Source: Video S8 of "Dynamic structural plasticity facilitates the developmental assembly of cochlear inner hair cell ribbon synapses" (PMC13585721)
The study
The authors culture organs of Corti from early postnatal mice (P5-P7, 1-2 days in vitro) and use live 3D spinning-disk imaging to follow ribbon precursors, the presynaptic scaffold material of inner hair cells, while synapses are developing.

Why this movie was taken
It is one of several close-up examples of precursor behaviour near a single synaptic contact. Magenta is RIBEYE fused to a fluorescent protein (AAV-expressed), marking ribbon precursors; cyan is the postsynaptic density (PSD), PSD95-HaloTag labelled with a JaneliaFluor ligand. Both are shown as rendered 3D surfaces. White spots and lines are probably tracked precursor positions and paths (not explained in the legend). No drug treatment is mentioned. The related figure gives P7, 1 day in vitro; exact mouse line and fluorophore are not stated for this clip. Single panel; scale bar 1 µm. The printed clock runs from about 11 to 40 min; the paper's frame intervals are 45-80 s. The rainbow bar is a time colour code.

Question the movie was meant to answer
How does ribbon precursor material next to a PSD behave over time, in position, size, shape and number?

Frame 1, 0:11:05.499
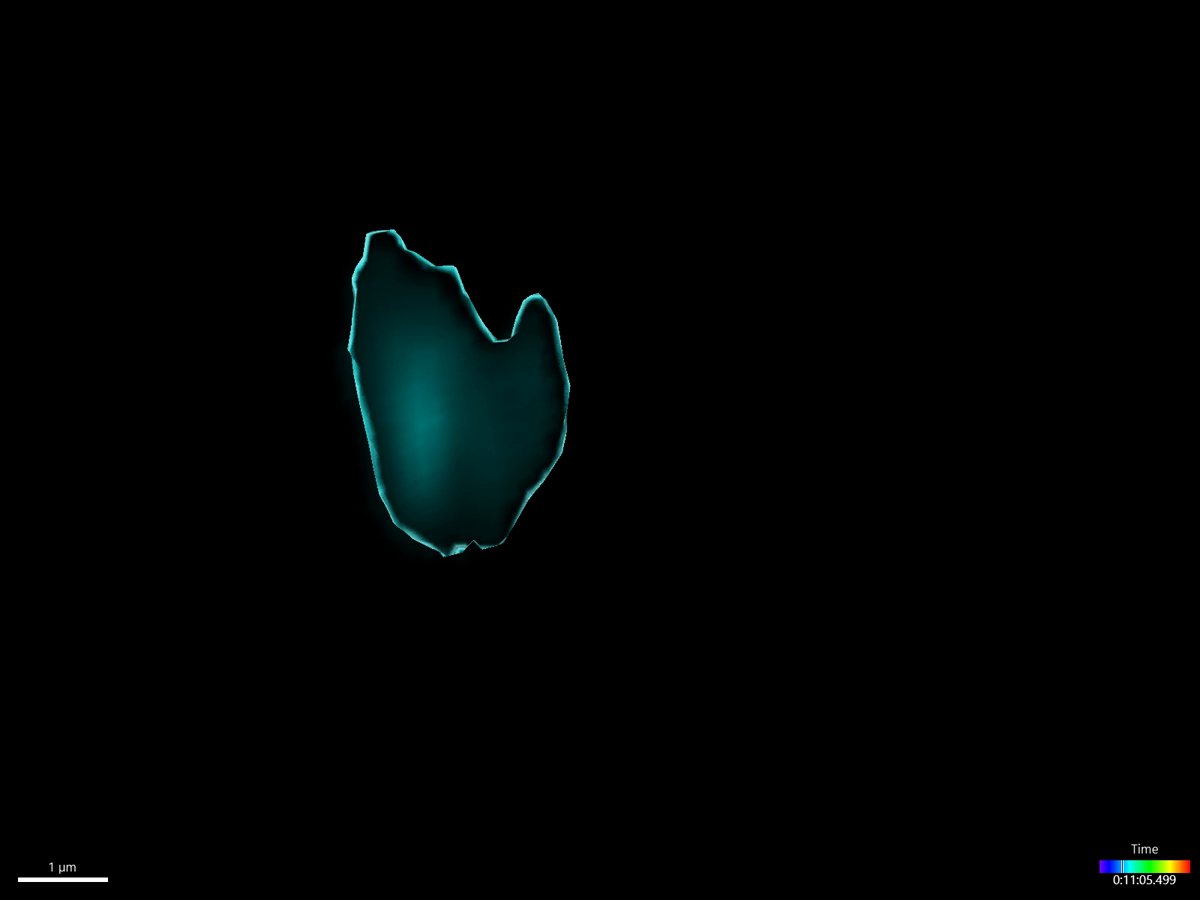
The inner hair cell passes sound information to spiral ganglion neurons through ribbon synapses. On the hair cell side, a RIBEYE-built scaffold tethers glutamate-filled vesicles close to the calcium channels of the active zone. On the neuron side, PSD95 anchors the receptor machinery in the bouton's postsynaptic density. In the first postnatal week these contacts are still being assembled. From other work, small ribbon precursors form in the cytoplasm, travel partly along microtubules, and join at active zones, so that many small ribbons give way to fewer, larger ones. The movie asks whether precursors beside one contact arrive, stay, fuse, split or leave.

At this moment the postsynaptic side is in place, but no precursor is displayed beside it: PSD95 forms one continuous patch and no RIBEYE surface or track is present. The patch spans about 2.5 by 3.6 µm and is notched into two unequal lobes, large for a single PSD. It may be an immature, extended density or neighbouring densities merged together, and optical blur and surface thresholding probably enlarge it. The missing RIBEYE does not prove an empty active zone, since precursors could be below threshold, outside the selected tracks, or hidden by the rendering.

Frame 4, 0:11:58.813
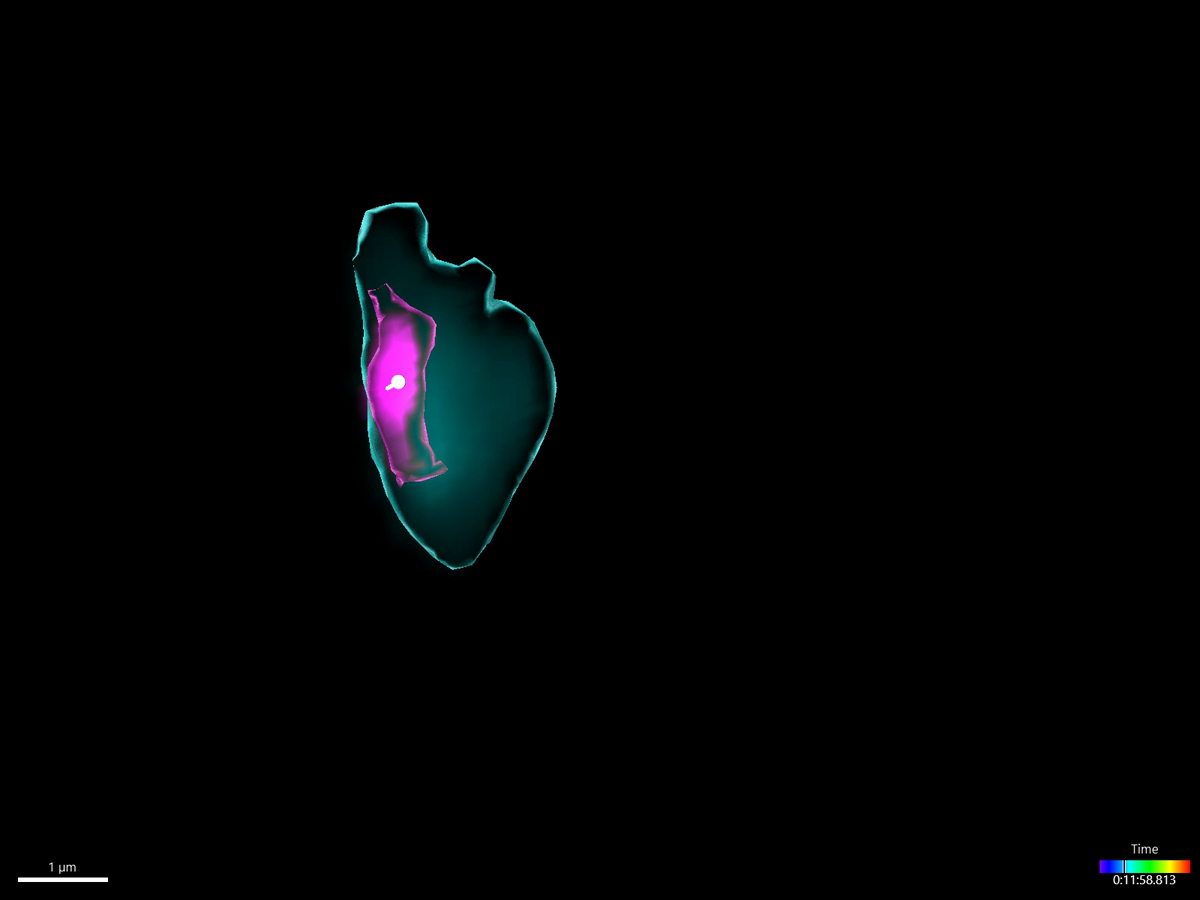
A ribbon precursor now sits against this contact, as expected if scaffold is anchored at or near the active zone. The RIBEYE body lies along one flank of the PSD95 patch, overlapping it in projection. It probably did not assemble or arrive just now: it is already about 2 µm long one imaging step (roughly 47 s) after none was displayed, with no smaller intermediate or approach path, so a tracking or rendering start is likelier.

In the next step its centre moves only about 0.15 µm, slightly toward the middle of the patch, which fits confinement better than directed transport. The body becomes narrower and slightly longer, from roughly 0.9 by 2.0 to 0.7 by 2.2 µm. Flexible scaffold, rotation or two unresolved precursors could explain this, as could surface-fitting noise. It stays one object, so no fusion or fission is visible.

The PSD95 patch persists and its deep notch fills in. A filled notch does not decide between one extended density and two close ones, since neighbouring densities can blur together.

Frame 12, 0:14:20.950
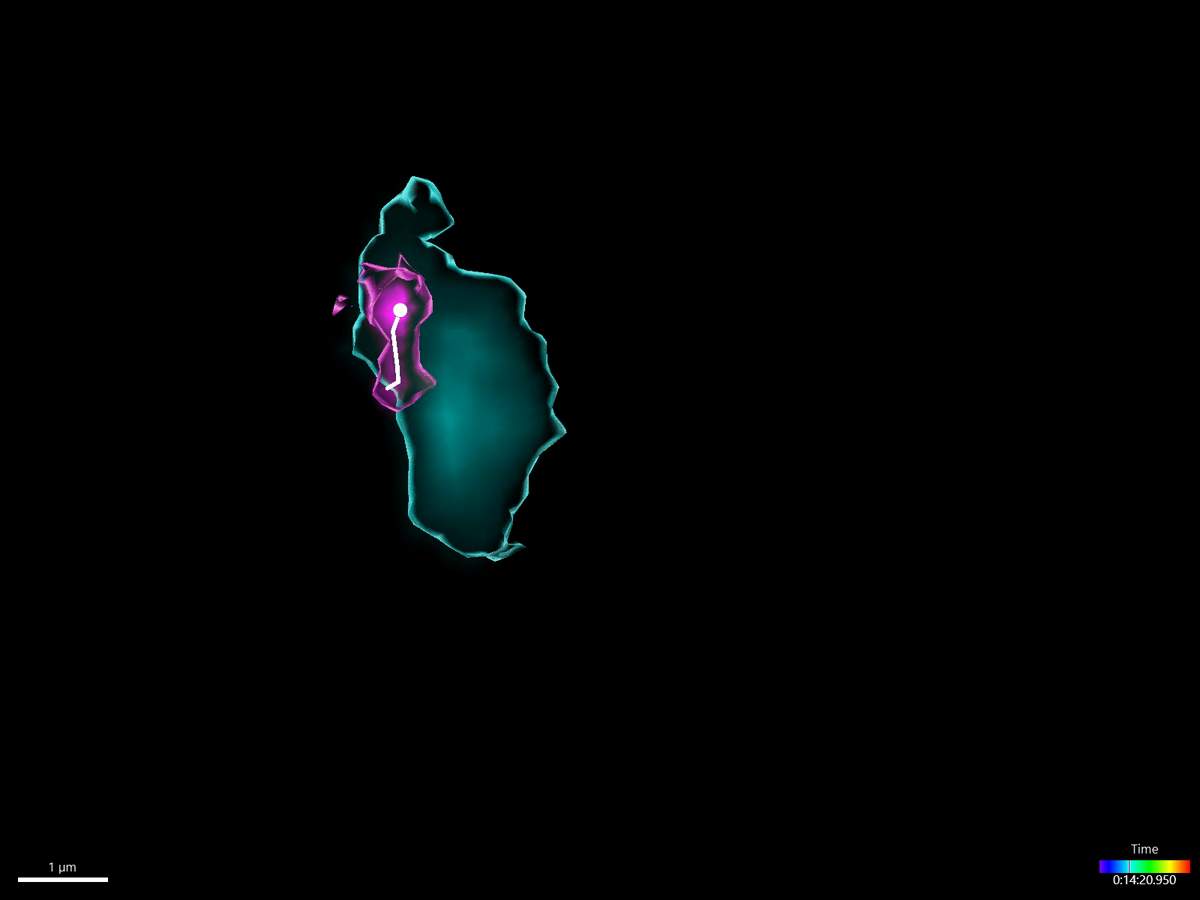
The ribbon precursor slides along the flank of this contact while staying beside the PSD, so it seems confined but not rigidly fixed. Its tracked RIBEYE centre moves about 0.8 µm along the edge, mostly after the first minute. PSD95 itself shifts by 0.1-0.2 µm, mainly sideways, so perhaps 0.7 µm is movement relative to the contact. The average, about 6 nm/s, is close to the 5.5 nm/s reported for microtubule-associated precursors in mouse inner hair cells, whose transport is slow and stop-and-go (PMC11042220). Speed therefore cannot exclude a motor-driven slide; loose tethering, or redistribution of scaffold within the body, would also fit.

The precursor first shortens from about 2.2 to 1.6 µm as its trailing end draws in, then re-extends slightly into a two-lobed, waisted form. The waist could precede fission or reveal two joined precursors, but the lobes remain connected. A RIBEYE speck about 0.2 µm across now lies just outside the PSD; at this size threshold noise is likelier than a shed fragment or a new arrival.

The PSD95 patch again has a necked lobe, so its notch comes and goes and cannot settle whether densities are merged.

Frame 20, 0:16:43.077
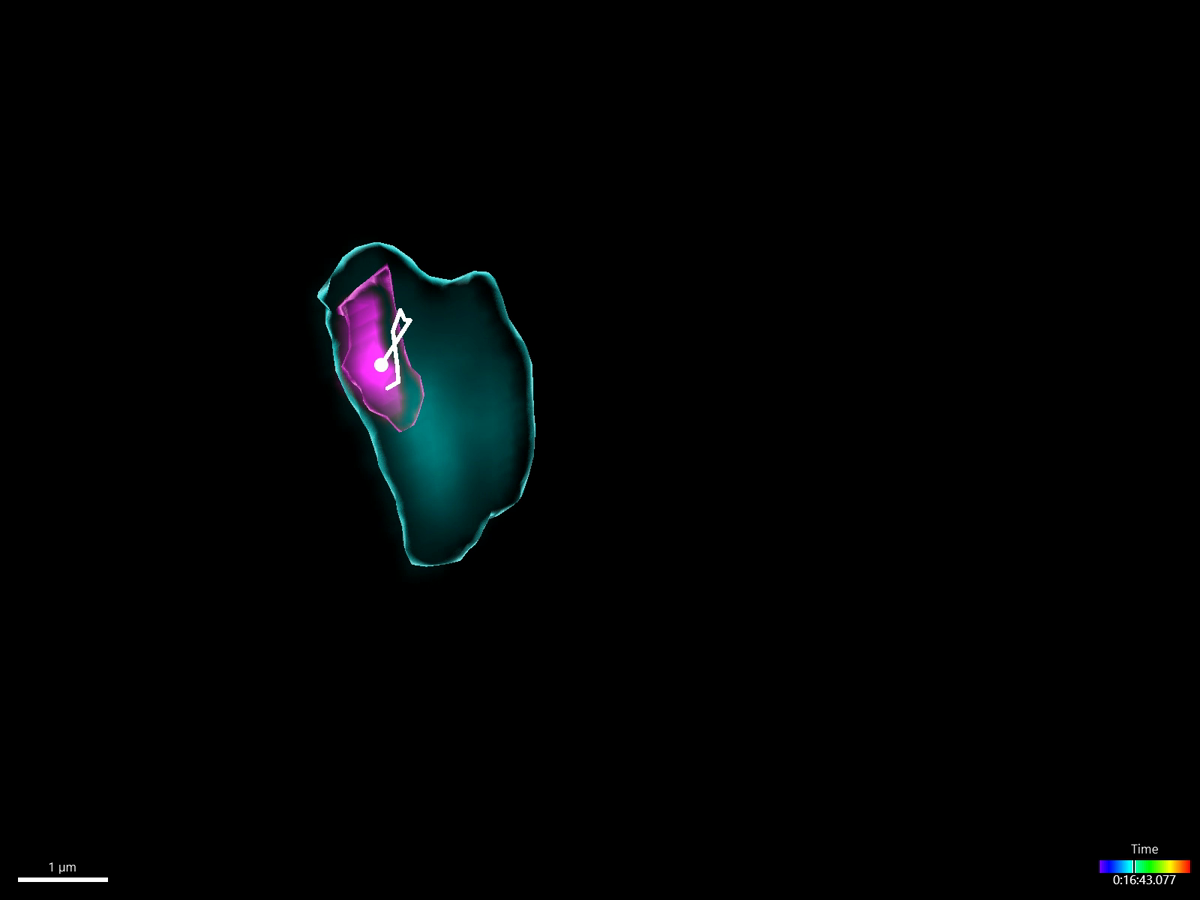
The ribbon precursor reverses direction along the contact, which argues against steady one-way transport and favours confined, back-and-forth movement. Its tracked RIBEYE centre stays within about 0.15 µm for nearly two minutes, then steps back about 0.6 µm between two successive images, about 47 s apart. The PSD95 patch shifts with it by about 0.2 µm, and the RIBEYE outline moves less than its centre along the contact. Tissue drift and redistribution of scaffold within the body therefore probably explain part of the step, with loose tethering or a brief motor pull possible for the remaining 0.4 µm.

The precursor first sharpens into a dumbbell about 2 µm long, then becomes one compact bar. The waist thus did not lead to fission; two touching precursors may have coalesced, or one flexible body reshaped. The nearby speck is gone, as threshold noise would be. The PSD's necked lobe also retracts, leaving RIBEYE wholly within its projected outline.

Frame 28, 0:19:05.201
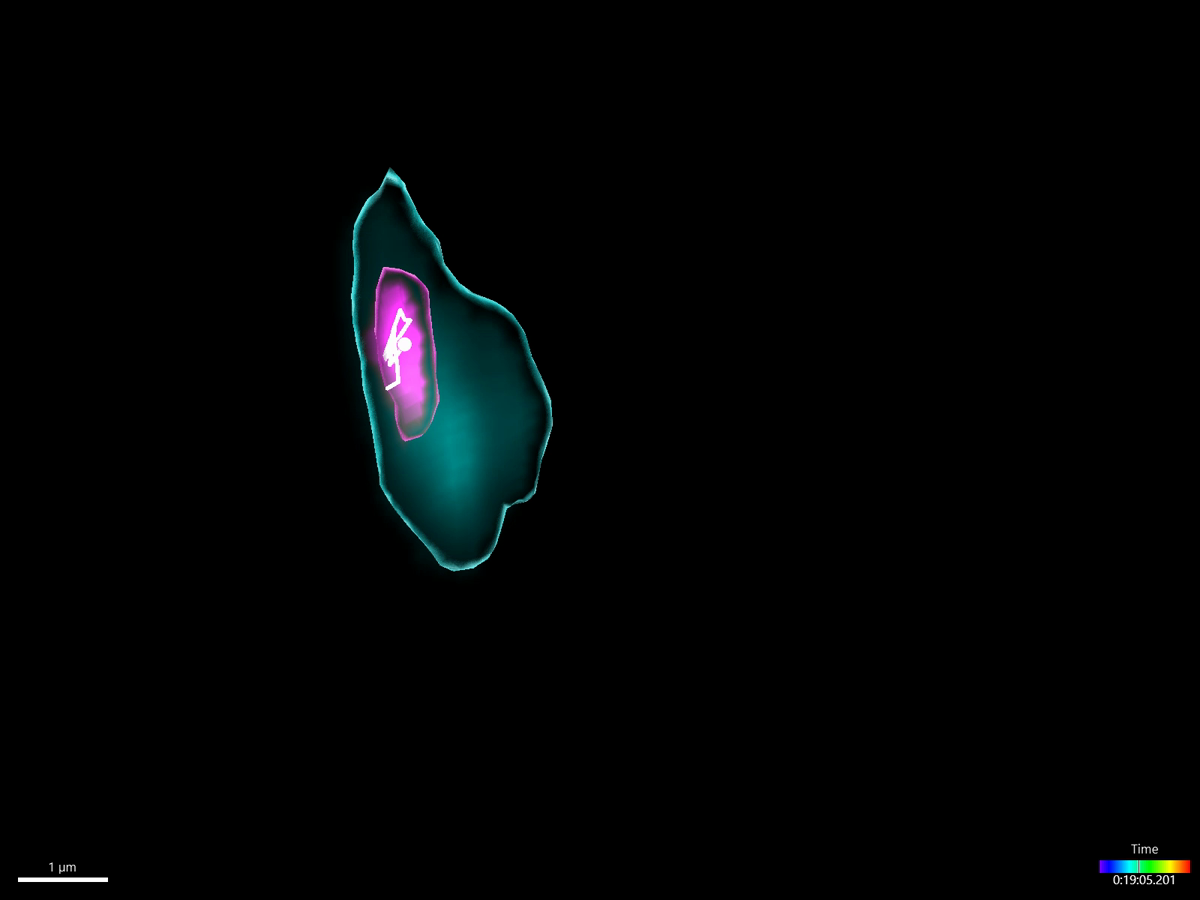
The ribbon precursor stays beside the PSD and rocks around one place, strengthening the case for loose anchoring at this contact. Its tracked RIBEYE centre moves about 0.4 µm along the flank in the first minute, returns close to where it started, then shifts about 0.3 µm forward again. The bright core of the PSD95 patch also shifts about 0.2 µm forward and back in step with it, and the patch ends about 0.15 µm to the side, so up to half of the rocking may be shared motion of the synapse or tissue.

The scaffold also changes form, from a bar to a broad-headed, tapering body and back to a bar about 1.9 µm long. As RIBEYE weight moves from one end to the other, the centre follows, so bending, tilting or internal rearrangement probably explains much of the rest. The precursor remains a single object, with no visible fusion or fission.

The PSD extends about 1 µm at one end, first as a narrow neck and then as a broader taper. This dim PSD95 could be lateral spread or a weak neighbouring density crossing threshold; the RIBEYE does not follow it.

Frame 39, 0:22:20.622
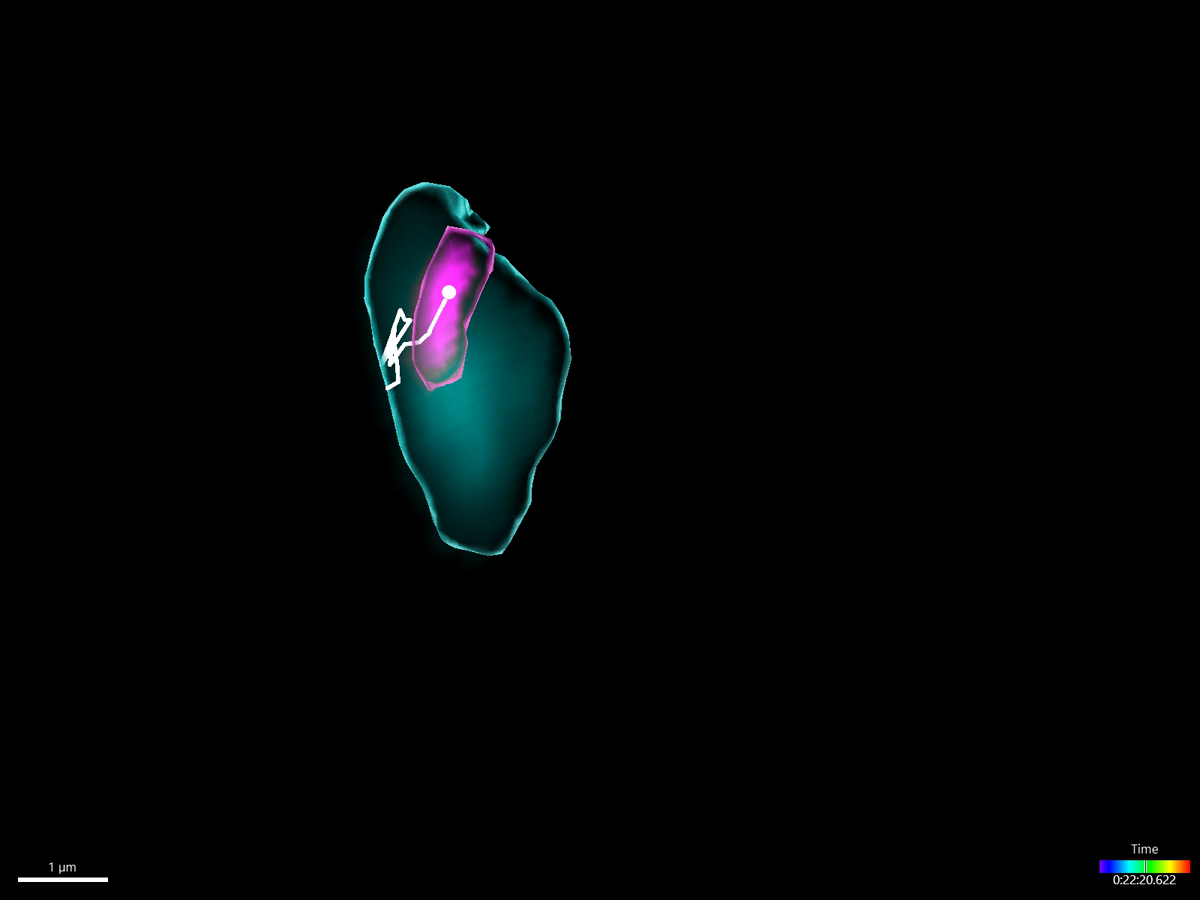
The ribbon precursor eases inward from the flank where it had been rocking, so its hold on this contact allows some sideways movement as well as sliding. Its tracked RIBEYE centre drifts about 0.3 µm inward over two minutes, pauses, then shifts nearly 0.5 µm in a single step between images as the body tilts. PSD95 moves about 0.3 µm in much the same direction during that last step, so most of the jump is probably shared synapse or tissue motion. Over the whole interval only about 0.35 µm is clearly movement relative to the contact. Pivoting on a loose tether, or a brief microtubule-based pull, could explain this remainder.

The scaffold first stretches from about 1.9 to 2.5 µm with a dim, necked tail. The tail then disappears, a small lobe appears at the opposite end and a RIBEYE sliver lies near the former tail, before one compact bar remains. Small precursors may briefly attach or detach, but such dim material could equally be crossing threshold; no lasting fission or fusion follows.

The PSD's dim end lengthens and then rounds up beside the precursor, so its spread is also reversible.

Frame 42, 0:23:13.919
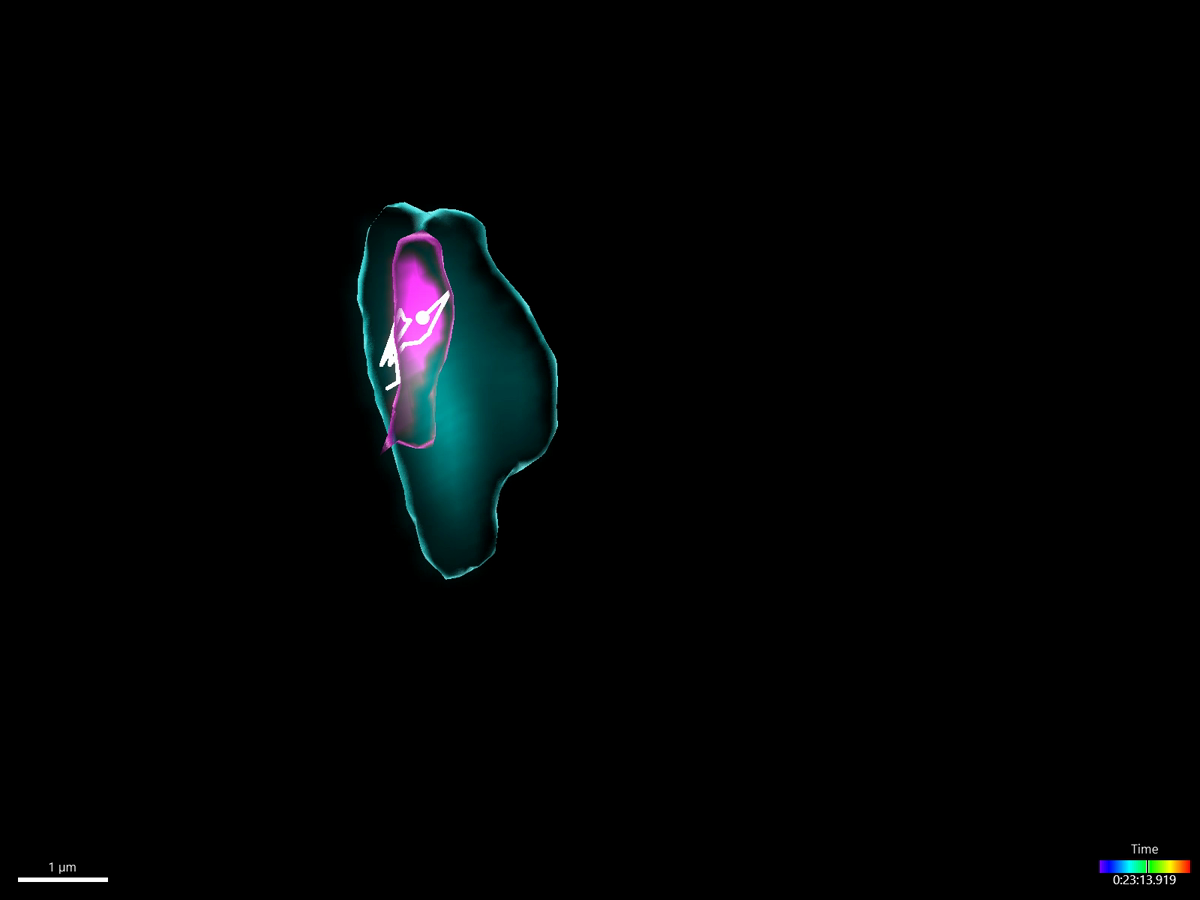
The ribbon precursor swings back toward the flank it had just left, so its crossing of the contact was an excursion within a confined range, not the start of a departure. Its tracked RIBEYE centre reverses by about 0.4 µm in 53 s, but the PSD95 patch shifts about 0.25 µm in broadly the same direction. Only about 0.2 µm is therefore clearly movement relative to the contact, and shared synapse or tissue motion probably explains much of the rest.

The scaffold also loses its tilt, lining up with the PSD's long axis, and lengthens from about 1.9 to 2.4 µm by regaining a dim tail. This return fits pivoting on a loose tether. The tail could be flexible scaffold extending, or a small, weakly labelled precursor joining, but dim RIBEYE crossing threshold is equally possible. The body remains connected, so no fission is visible.

The PSD's precursor end becomes shallowly cleft and its opposite end narrows into a neck, again without separating.

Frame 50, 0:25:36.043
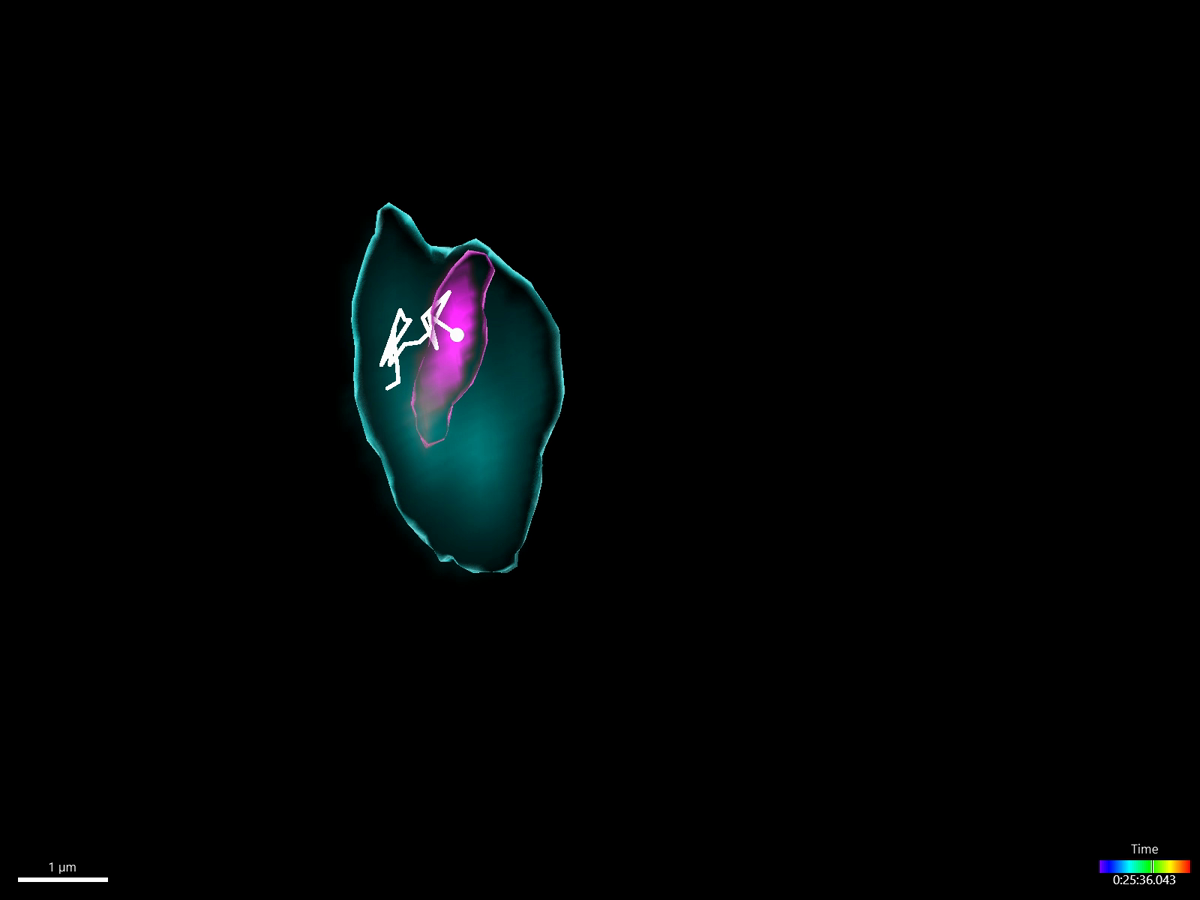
The ribbon precursor makes a second inward excursion across the contact, so its range includes a repeated sideways swing as well as rocking along the flank. Its tracked RIBEYE centre first moves about 0.4 µm along the PSD and returns, but the PSD95 patch shifts by 0.2-0.25 µm in the same sequence, so synapse or tissue motion probably explains over half of that. In the last 53 s the centre moves almost 0.4 µm inward while the PSD outline barely shifts, making this step mostly movement relative to the contact. The body tilts as it crosses, which again fits pivoting on a loose tether; a brief motor pull remains possible.

The dim tail narrows to a neck, then broadens and merges into a tapering body about 2.3 µm long. This looked close to fission, but the tail never separates; flexible scaffold or a loosely joined small precursor could explain it.

The PSD loses its end cleft, then forms a pointed lobe beside a new notch, and the precursor does not enter that lobe.

